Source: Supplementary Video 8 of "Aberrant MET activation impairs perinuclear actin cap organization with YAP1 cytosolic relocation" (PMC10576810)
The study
The authors ask how the receptor tyrosine kinase MET affects actin organisation, nuclear shape and cell movement. They use LoVo, a human colorectal cancer line whose own MET is uncleaved and constantly active, and knock MET out with CRISPR/Cas9.

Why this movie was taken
It is the rescue condition of the random-motility experiments. The cells are LoVo MET-knockout cells given TPR-MET, a constitutively active MET fusion protein, by retrovirus. Companion movies show the MET-active and MET-knockout cells. Cells were plated in 96-well plates, left about 12 h, then filmed on a Phasefocus Livecyte at 10X for more than 48 h, one image every 1 to 4 h (exact interval for this file not stated). Single greyscale panel of label-free quantitative phase images; no fluorescent marker, so brightness reflects optical phase delay, broadly thicker or denser material. No clock or scale bar is visible in the first and last frames. The file repeats images: about 38 of its 584 frames are distinct.

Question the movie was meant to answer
How do knockout cells with active MET put back move over time, in speed and in the shape of their paths?

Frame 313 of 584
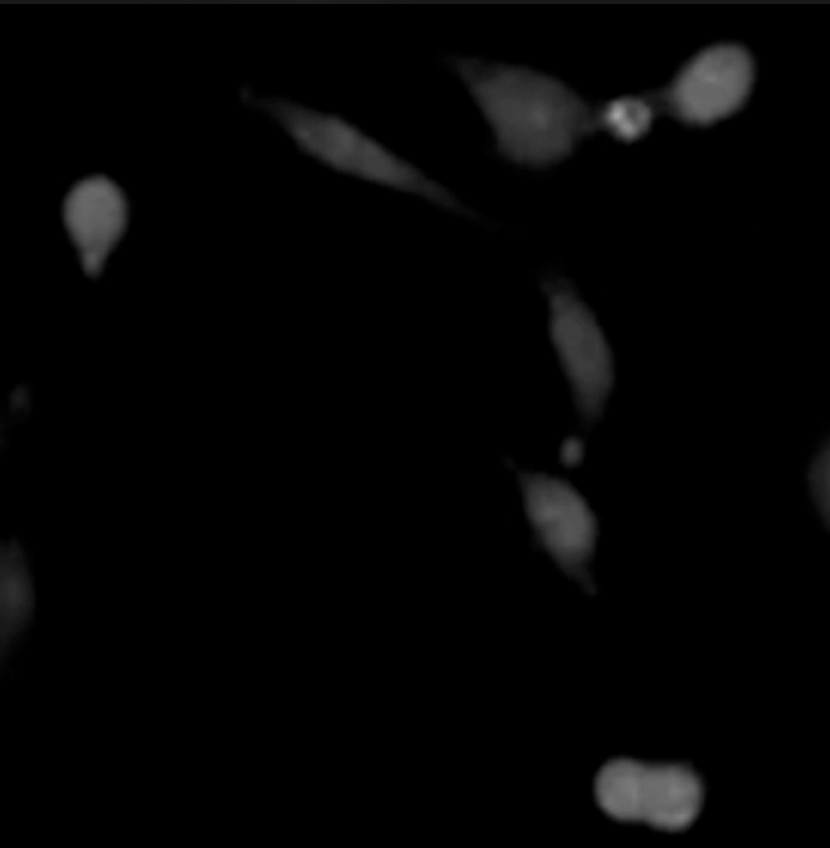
These are LoVo colorectal carcinoma cells that lost their own constitutively active MET and were then given TPR-MET. In other work, this fusion's TPR coiled coil dimerises the MET kinase domain without ligand. It lacks MET's extracellular and membrane-spanning parts, so it signals from the cytosol; through GRB2 and SHC it couples to RAS-MAPK and PI3K pathways (PMC4234027), which can drive actin protrusion and adhesion turnover. A crawling cell must extend a front, grip the substrate and retract its rear; the experiment asks how fast rescued cells do this and whether their paths persist in one direction or wander.

The cells are sparse and mostly separate, leaving free substrate to explore. Several are spread and polarised: one is a long spindle tapering at both ends, and two shorter central ones also taper, their low phase delay fitting thin, adherent bodies. Others are compact and thicker, including a teardrop cell with a single short tail, perhaps poorly spread or retracting.

The rounded, tightly joined pair are new daughters: over the last few sampling steps, one spindle there broke into irregular lobes and reappeared as two spheres. The two central cells are sisters too, from a rounded cell that split five steps earlier; the small particle between them already rode on their mother, so it is not a remnant of that division. The denser, grainy body between two upper cells may be a dying cell or fragment.

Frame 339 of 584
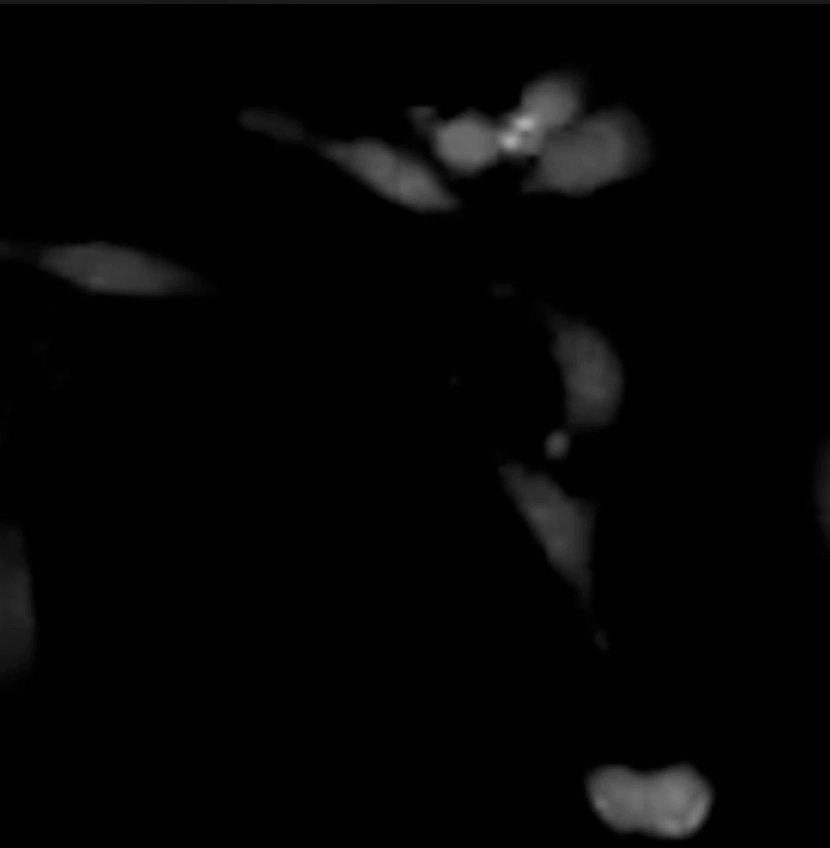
The rescued cells are cycling between compact and spread states, and reshaping outpaces net travel in several of them. The teardrop cell withdraws its tail, rounds up completely, then flattens into a long, thin spindle. Its earlier shape was therefore a passing state, probably loss of adhesion followed by renewed actin protrusion and grip; no second cell appears, so mitosis is not supported.

In the upper cluster, the broad spread cell seems to round into a thick body, and two smaller compact cells then flank the grainy body. Three cells become four without any jump in the cluster's total phase delay (within about 10%), so division is far likelier than a cell arriving, although individual identities are uncertain across hour-scale gaps. The previously compact neighbour has apparently flattened. The spindle advances toward this group, then draws back and shows a long extension on the far side, so its path is not persistent.

The two central cells reshape almost in place. The lowest pair stays joined throughout, so these recent daughters keep their contact well after cytokinesis instead of crawling apart.

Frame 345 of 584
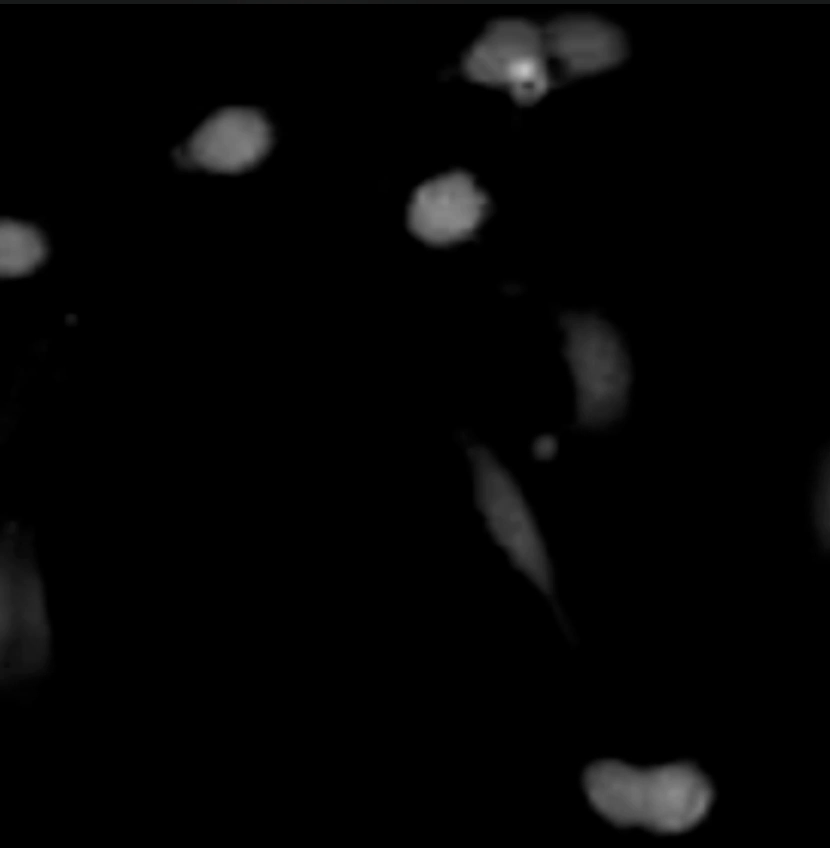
The upper cluster breaks apart, and several of its cells switch from spread to compact within one hour-scale sampling step. Two thick, rounded cells now stand apart from the group. The simplest match is that the spindle pulled its body along its long extension while the compact cell left the grainy body, but these identities could be swapped. The spindle beside the field edge clearly draws up toward its own thin process. This fits protrusion and grip at one end, then actomyosin contraction and release of the other: travel in bursts rather than steady gliding.

One rounded cell has a ragged margin, perhaps from blebs or retraction fibres; early mitosis is possible, but no division is visible. The two cells still together carry the grainy body with them, so it is stuck to them, probably as adherent debris.

The lower central cell narrows and shifts sideways, while its crescent-shaped neighbour and the joined pair barely move, so motility differs between rescued cells.

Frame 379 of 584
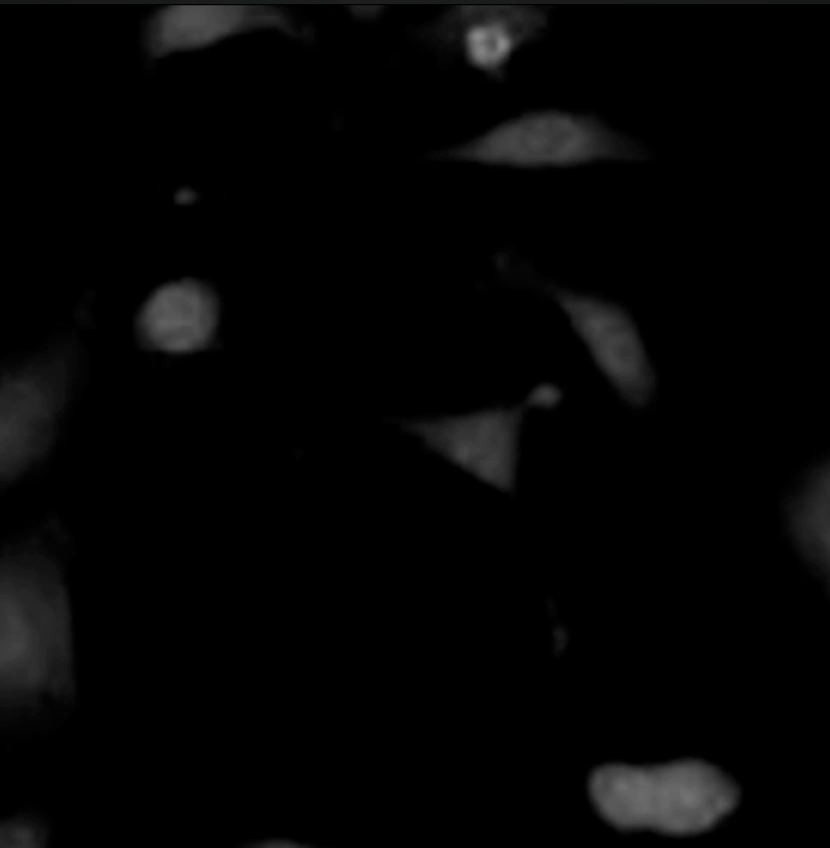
The rescued cells re-spread and disperse, with long protrusions that do not commit them to a direction. The ragged, rounded cell flattens into a single bipolar spindle, which argues against the early mitosis considered before. Its body then pauses while a very long, thin process grows from one end. In the next step the process is gone, the body has shifted the opposite way by about one and a half cell diameters, and a small particle sits where the tip had been. Probably the tip stayed anchored and broke off as the opposite pole gripped and actomyosin pulled the body away.

The cell at the field edge crawls inward over several frames, slows, then rounds again. The upper pair separates, one cell leaving while the other spreads thinly and keeps the grainy body, so that contact was temporary.

The lower central spindle first jumps about one cell diameter sideways as it becomes three-cornered, leaving a tiny remnant near its old tail tip. It then barely travels, probably because competing fronts pull against each other. Its crescent-shaped neighbour polarises late, sending out a thin process. The lowest pair stays joined.

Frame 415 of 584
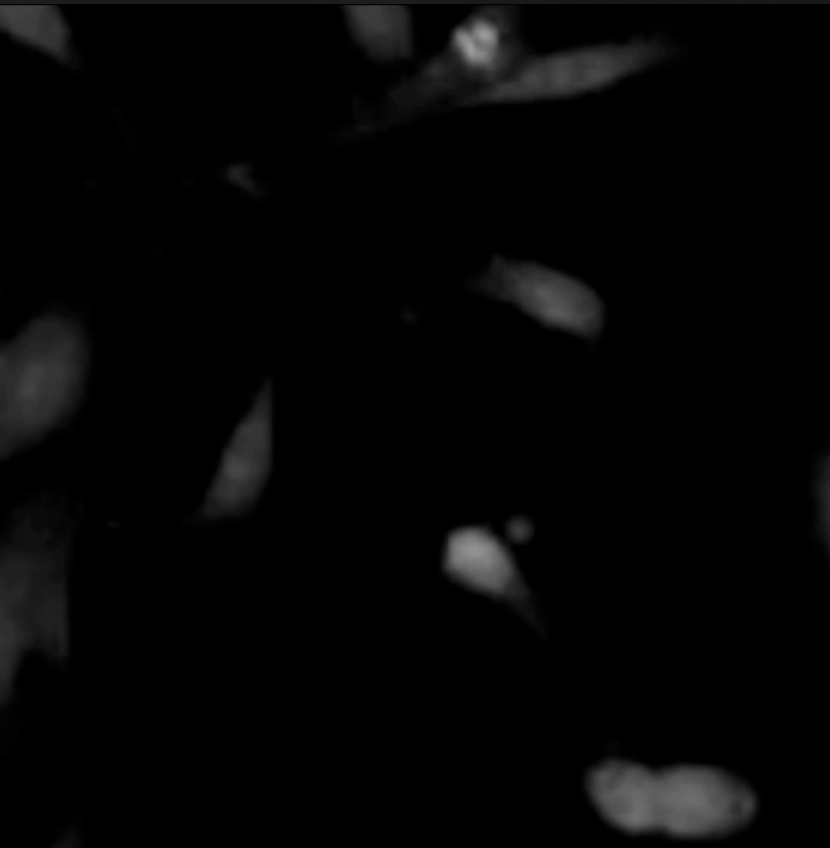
The rescued cells now show the pull-up step of crawling clearly. The three-cornered central cell elongates, becomes three-cornered again, and then extends one corner as a long thin process. In the next step its body sits closer to the process tip, which has hardly moved, and the cell is compact with high phase delay. Probably the tip held its adhesions while actomyosin contracted and the other corners let go. This supports the competing-fronts idea: travel began once one front won. The small particle moves with the cell, so it is probably attached.

The rounded cell flattens into a spindle without dividing, so its rounding was again a temporary loss of spread shape. It extends toward the upper spindle, then reverses and travels the other way; contact repulsion is possible, but no touch is visible. The crescent-shaped neighbour also backtracks, then advances behind a ragged front.

A spindle joins the thin cell bearing the grainy body, making contacts there reversible, while the lowest pair stays joined and nearly still.

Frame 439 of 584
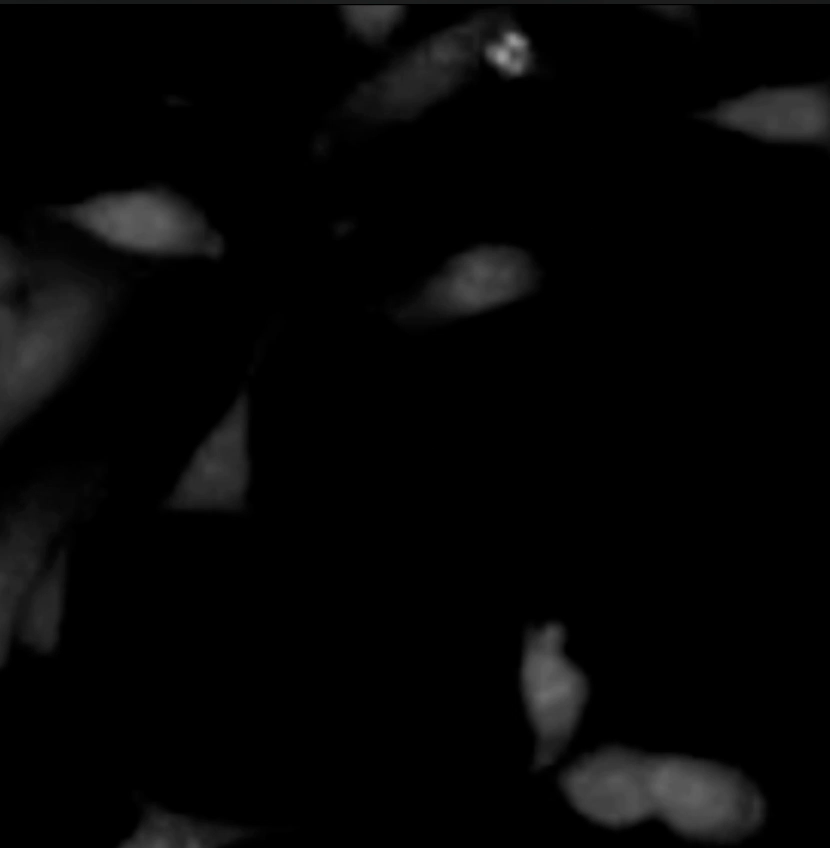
The rescued cells are still pulling themselves forward, and one now holds a direction for several steps. The compact central cell moves into its single tapered process, so that tail was its front, not a dragging rear. Its body flattens into a spindle, then advances again until its tip lies beside the joined pair; contact is not clear. Probably one actin-rich pole stays dominant while the rear releases repeatedly. The small particle follows at the rear, strengthening the case that it is attached.

A cell entering from the corner does something similar: it points a long process inward, moves in and rounds up, then re-spreads into a spindle. The upper spindle slides off the thin cell and leaves for the field edge, while the grainy body stays behind with the thin cell.

Other cells steer or stall. The ragged-fronted cell turns its front with modest travel, and the left-central one broadens into a triangle almost in place, probably by opening competing fronts. The joined pair stays put, so persistence varies widely between cells.

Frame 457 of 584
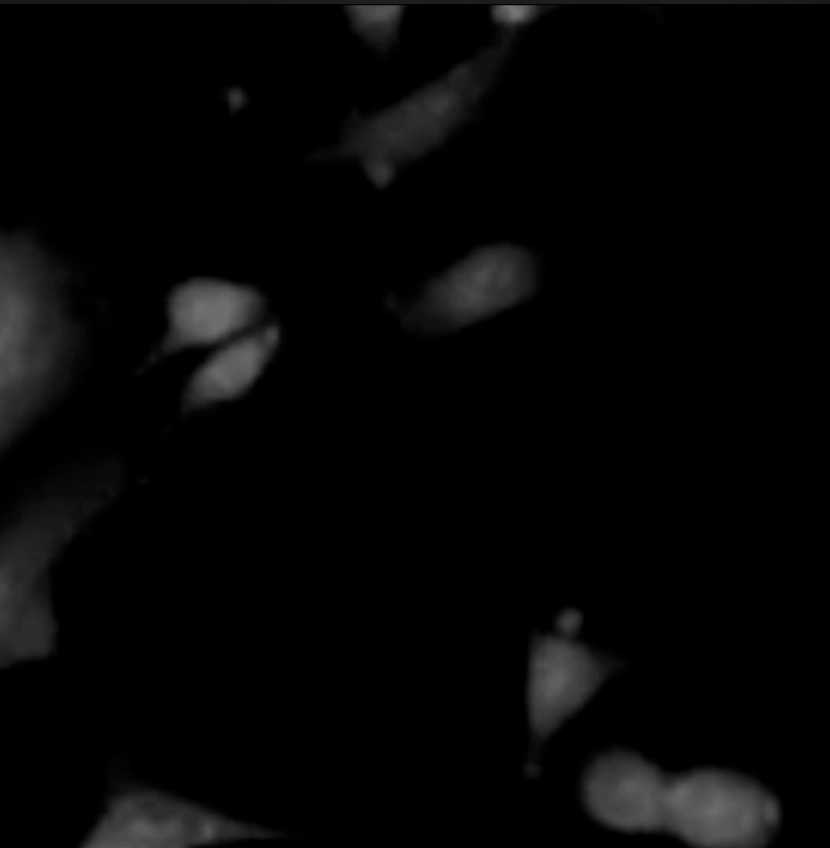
The left-central triangular cell resolves its competing fronts: it had a faint, thin process at one corner, and its body first moves up along that line as a spindle, then shortens and thickens with little further travel. This is probably protrusion and grip followed by actomyosin contraction. Its upper neighbour withdraws both tapered ends and becomes a dense sphere, then regains polarity with a thin tail and shifts toward the spindle until the two lie side by side. Both cells were present beforehand, so the new pair is an encounter, not a division; a cleft remains, and adhesion is not shown.

The central run does not persist. That cell becomes three-cornered and stalls near the joined pair; contact inhibition is possible, but no touch is visible. The pair shifts slightly and its waist deepens, perhaps as the contact loosens.

The thin cell draws away from the grainy body while a narrow strand still points to it, so their attachment is giving or stretching. The upper spindle leaves the field, and the ragged-fronted cell barely moves.

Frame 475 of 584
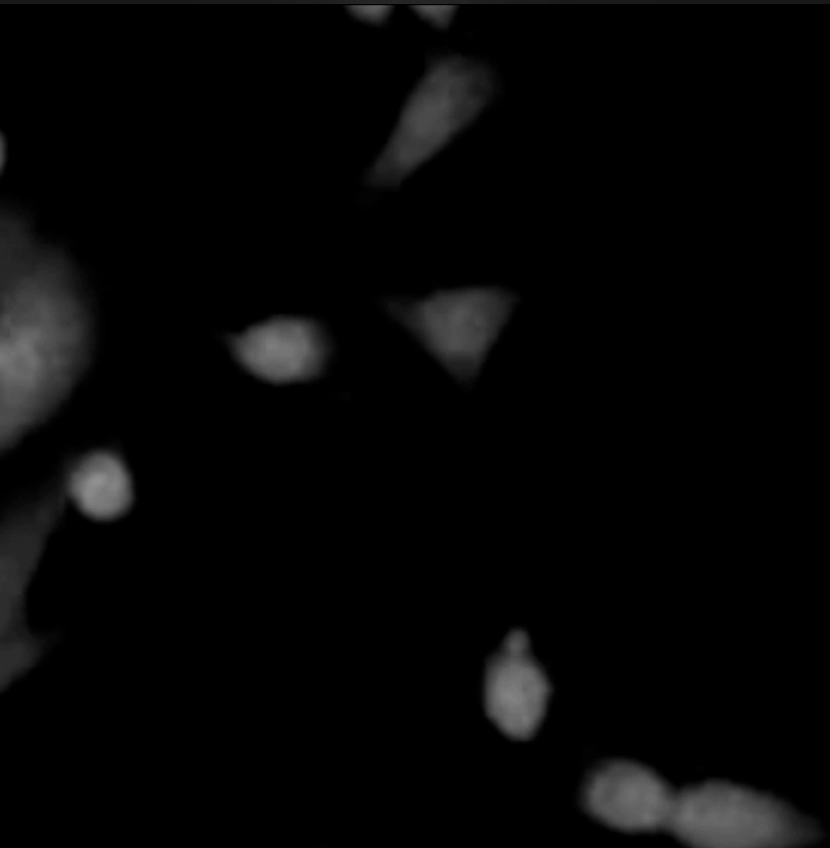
The side-by-side encounter ends within one sampling step, so that contact was brief and non-adhesive. One cell goes back along the line of its thin trailing process and rounds up against the thin cell at the field edge. The other extends a taper the opposite way, then brings its body forward, leaving a short tail behind. Contact repulsion is possible, though identities could be swapped across the gap. The sphere may be losing its grip or entering mitosis; no division is seen.

The three-cornered cell near the joined pair first thins and lengthens its processes, then withdraws them into a dense oval slightly farther from the pair. Probably no front won and contraction stripped the adhesions. Its particle stays on, further supporting attachment.

The ragged-fronted cell opens three corners with modest travel. The thin cell loses its strand to the grainy body and becomes a wedge. In the joined pair, the outer cell polarises away while a narrow waist still holds its partner.

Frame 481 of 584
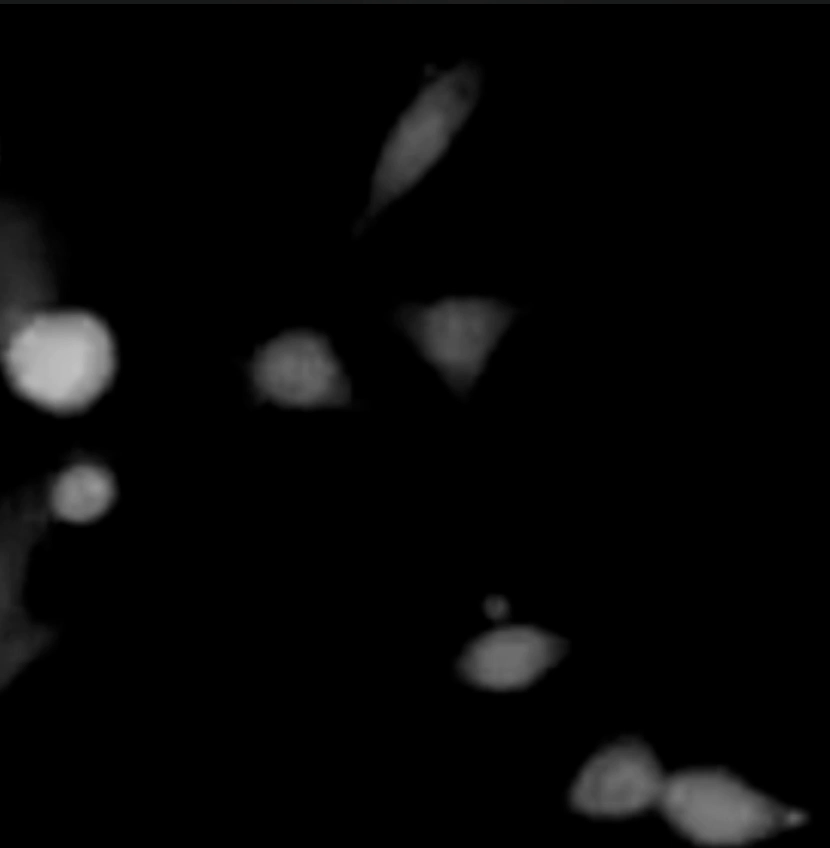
A very large cell that was spread at the field edge, above the thin edge cell, pulls in within one hour-scale step to a smooth sphere with the highest phase delay in view. Its integrated phase delay is about twice that of an earlier rounded cell here that split into two, so it may be polyploid. Its even outline fits mitotic rounding, in which cells loosen their adhesions while cortical tension and osmotic pressure rise. No furrow is visible, so detachment or early death remains possible. The faint sheet behind it may be its unretracted edge or a neighbour. The smaller sphere below stays round, undivided and nearly still.

The dense oval cell near the joined pair regains two tapered poles, turned across its former axis, and shifts away from the pair. Its particle travels with it but now sits across a gap, so any link is too thin to see. The left-central cell withdraws its tail and spreads a new corner forward, suggesting renewed protrusion.

In the joined pair, the outer cell shortens and thickens yet keeps the waist, so polarising away did not separate them.

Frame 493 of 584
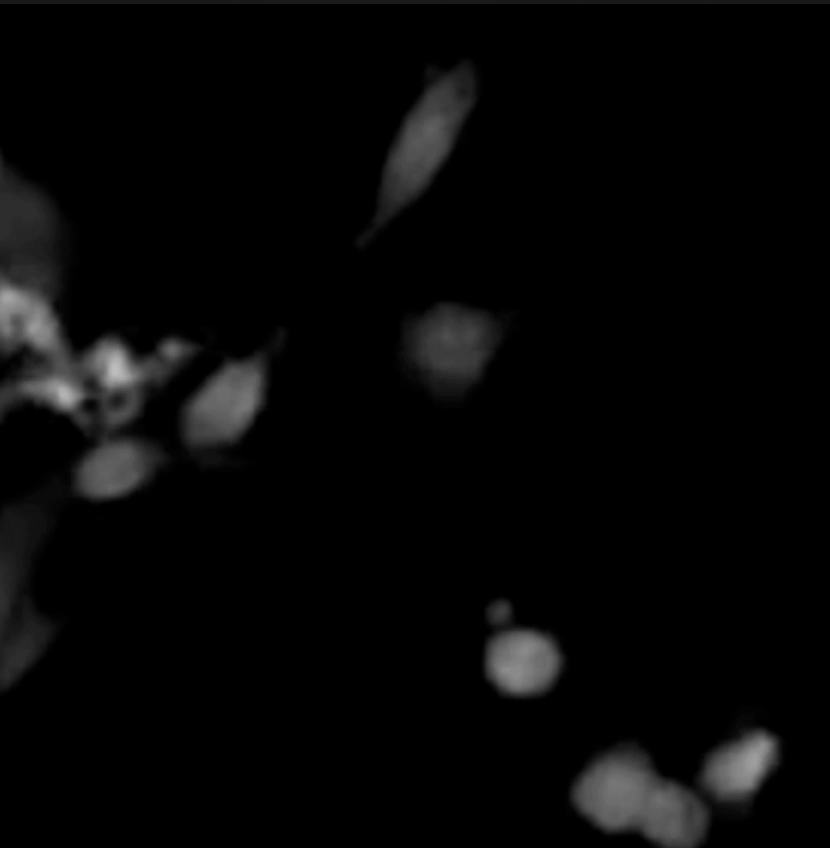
The large sphere at the field edge breaks up within one sampling step into dense lobes, strands and a hollow, ring-like body. Two processes fit. In apoptosis, caspases unleash actomyosin blebbing and the cell splits into bodies. In division, the polar cortex softens in anaphase and blebs, which relieves the pressure raised by the furrow (PMC8065111). The second has support in this movie: the mother of the joined pair took a similar irregular, lobed form one step before two spheres appeared. Most of the sphere's integrated phase delay is still present, so its contents have not leaked, although early apoptosis would keep them too. A violent, perhaps abnormal division is therefore at least as likely as death. The faint sheet beside it persists, so it was probably a neighbour.

The smaller sphere becomes a tapered oval without dividing, so it had only lost its spread shape temporarily. The left-central cell reverses toward the lobes, trailing a thin tail.

At the lowest pair, three bodies replace two while their total phase delay stays the same, so the outer cell has divided and no cell entered from the edge. One daughter touches the old partner; the other, denser one stands apart.

The cell carrying the particle rounds up again, barely moving.

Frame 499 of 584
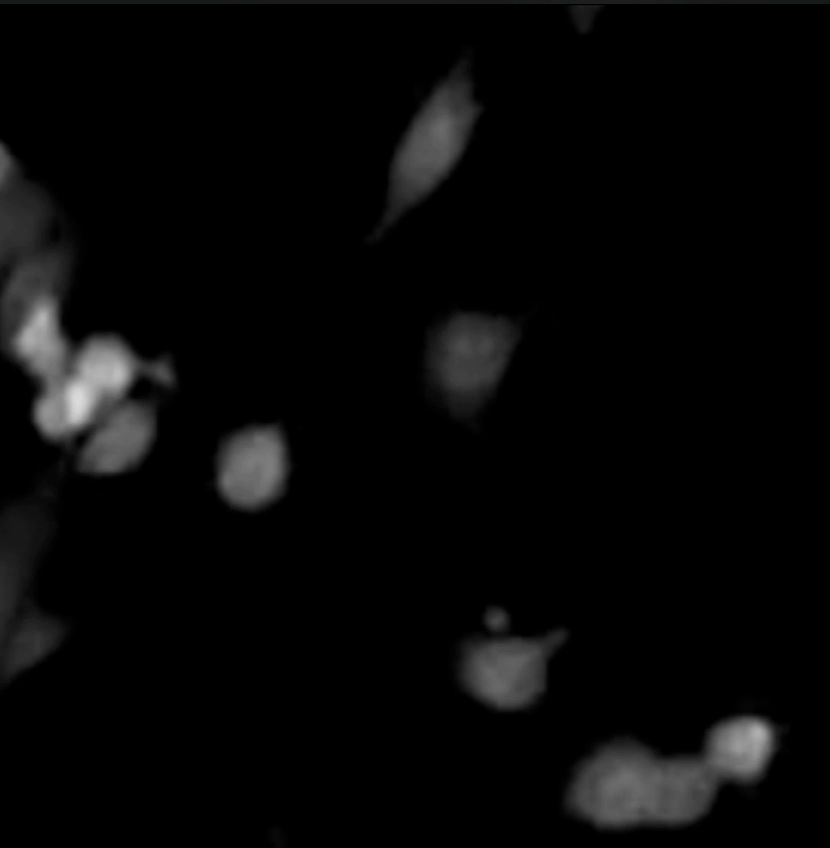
The lobes of the large cell draw together within one sampling step. The scattered lobes, strands and hollow ring give way to a tight cluster of dense, smooth bodies, one with a short necked remnant. Rounded apoptotic bodies would look like this, but so would daughters rounding up as the blebbing of division ends; several bodies approach small-cell size. The integrated phase delay at the site is no lower than that of the intact sphere, so nothing has lysed, and re-spreading would settle the matter. The neighbouring oval cell now touches the cluster, but engulfment is not shown.

The left-central cell reverses yet again, withdrawing its tail and moving away from the cluster as a compact body. The cell carrying the particle re-spreads with little travel and sends out one short process, so its rounding was again not mitotic.

In the lowest group, the separate dense daughter rounds and regains contact, making a chain of three, while the other two flatten. Sister cells can therefore separate and re-adhere within a step. The ragged-fronted cell shifts modestly, and the upper spindle barely moves.

